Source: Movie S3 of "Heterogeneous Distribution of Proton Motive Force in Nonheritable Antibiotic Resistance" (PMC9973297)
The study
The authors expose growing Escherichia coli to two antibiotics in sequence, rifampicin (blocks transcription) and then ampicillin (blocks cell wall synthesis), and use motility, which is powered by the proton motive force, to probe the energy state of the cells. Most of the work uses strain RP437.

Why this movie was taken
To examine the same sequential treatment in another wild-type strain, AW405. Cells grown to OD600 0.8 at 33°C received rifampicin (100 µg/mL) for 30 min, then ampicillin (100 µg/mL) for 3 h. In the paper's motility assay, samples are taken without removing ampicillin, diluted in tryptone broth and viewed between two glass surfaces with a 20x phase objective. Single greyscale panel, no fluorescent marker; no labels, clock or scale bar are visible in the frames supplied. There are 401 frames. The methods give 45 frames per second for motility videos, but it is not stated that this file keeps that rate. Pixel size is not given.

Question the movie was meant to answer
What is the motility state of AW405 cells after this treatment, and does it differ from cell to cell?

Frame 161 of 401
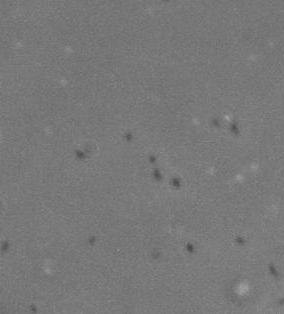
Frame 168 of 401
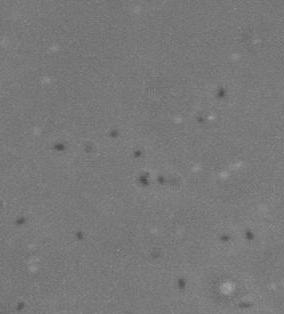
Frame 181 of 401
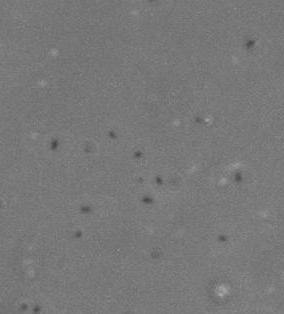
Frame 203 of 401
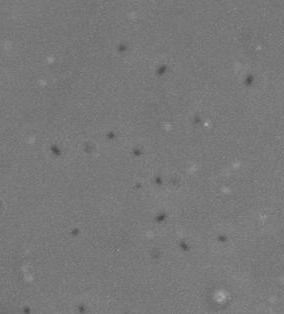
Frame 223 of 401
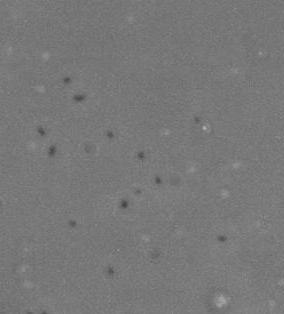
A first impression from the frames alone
The pivoting rod turns in the same sense as the swimmers' arcs, which does not fit a counterclockwise motor tethered to the same glass. Seen: the rod points outward from a pivot near one pole and steps clockwise on the display (top to upper right in 181-183, upper left to upper right in 258-263, left to top in 275-280). Nearby swimmers also arc clockwise. Known: beside one surface, a counterclockwise bundle makes cells circle clockwise seen from the liquid side, whereas a body tethered there by a counterclockwise motor turns counterclockwise from that side. The comparison is relative, so image mirroring cannot change it. Inference: this rod is either tethered with its motor held clockwise, attached to the opposite glass, or pinned at a pole and driven round by free flagella. The simple reading in the notes, a flagellar tether, may be wrong.

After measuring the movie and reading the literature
A stuck cell spins the way swimmers curve
In one movie, a treated bacterium stuck to the glass near one end turned steadily clockwise, as did the only other fast-spinning cell and all 25 curved swimming tracks, which fits (but does not prove) an already described look-alike of a flagellar tether: a glued-down body driven round by free flagella.

The cause cannot be tested here: filaments are invisible, there is one focus and no cheY-deleted control. What can be tested is the sense of rotation, and the reader saw it correctly.

The rod makes about eleven clockwise turns over frames 169-363, long axis pointing outward from a pivot near one pole. Its rate stays at 21-23 degrees per frame, disturbed when a swimmer overlaps it and when the stage starts to move. All 31 of 31 six-frame blocks are clockwise, non-rotating cells show no preference, and synthetic rods of either sense are read correctly. The rod was already attached when it entered view, since it shifts with non-swimming cells.

All 25 of 25 curved swimmer tracks in this movie are clockwise, from at least 7 cells in the first area and 6 in the second; 3 more are nearly straight. One other cell spins fast and is also clockwise (9/11 and 8/8 blocks), though shorter windows gave only p about 0.06 and its axis signal was unusable. So 2 of 2 fast rotators share the swimmers' sense. Against generality, 0 of 8 attached tracks in the SDB260 movie turn steadily, and their weak leanings are mixed. In that movie 24 of 24 curved swimmer tracks are clockwise.

The reader's physics holds. Beside one wall, pushers circle clockwise seen from the liquid, while a body held by a counterclockwise flagellum would turn the other way (established knowledge). A plain counterclockwise tether on the swimmers' glass is therefore disfavoured. Similar contrast makes opposite glass unlikely. A clockwise-held motor is less likely because there is no reversal over eleven turns, but it is not excluded. The favoured reading, a body stuck near one pole and driven by free flagella, is inference at about 65%; two agreeing cells could also be chance.

It is not new. The source paper already says that many motile treated cells adhered to the glass and rotated, powered by flagella, and calls them 'so-called tethered'. No direction appears in the passages I read or in the figures opened. The nearest opened paper, from the same laboratory, states that a cell can seem tethered yet pivot on its non-flagellated pole while an unseen filament turns it.

What is left is small: the sense of rotation of two treated AW405 cells, and a caution that such cells should not be read as single-motor tethers without a filament label. They still show powered flagella, so counting them as motile is unaffected.

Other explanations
1) Flagellar tether with the motor held clockwise (about 15%). For: gives this sense on the swimmers' glass. Against: about 11 turns without reversal (about 4.3 s if 45 fps), long for wild-type clockwise intervals (established knowledge), while swimmers make long smooth arcs. Not excluded. 2) Pinned body with off-axis thrust, sense set by chance (about 12%). For: n is only 2. Against: both agree with the swimmers, which is weak. 3) Counterclockwise tether on the opposite glass (about 7%). Against: similar contrast at one focus (rod 43, swimmers 30-44); tape-spaced slides are normally far deeper than a 20x depth of field (established knowledge; depth not stated). Focus series absent, so not excluded. 4) Tracking, mirroring or aliasing artefact (about 1%). Against: relative comparison, about 21 deg/frame steps, synthetic and non-rotating controls.

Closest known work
PMC7834020 (opened; eLife 2021, Helicobacter pylori) is the nearest. Same: pusher cells circle clockwise at a wall seen from the bulk; a cell can appear tethered yet pivot on its non-flagellated pole, turned by an invisible free filament, so motor direction is misread. It cites Dominick and Wu 2018 (Rotating bacteria on solid surfaces without tethering), Lele 2016 and Chawla 2020; searches did not find these and they were not opened. Differs: other species, no antibiotics. PMC9973297 (source, opened): adhered rotators counted, direction not given in passages read. PMC4438609 (not opened, abstract only): circular swimming of E. coli at surfaces. Left as new: only the sense of rotation in two treated AW405 cells.

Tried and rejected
Rod swam in and stuck at 161-168: rejected, it moves with non-swimming cells in a stage move. Cell (134,242), frames 1-139: wobble, net axis change -0.75 turn, no steady sense. Axis spectrum of the second rotator: too noisy, and its peak is slightly counterclockwise (-0.017, -0.025 turns/frame); centroid orbit used instead. Systematic survey of attached tracks in S4: 0 of 8 steady; nominal leanings are mixed, e.g. (128,211) counterclockwise 2/8 blocks p 0.028, (1,187) counterclockwise rotation p 0.044 with 8/20 blocks clockwise, (56,142) clockwise 11/15 p 0.047, uncorrected. Tumble rate not scored reliably: flagged turns are mostly from wandering or merged tracks, plus one kink. First end-of-track check crashed and was not rerun.

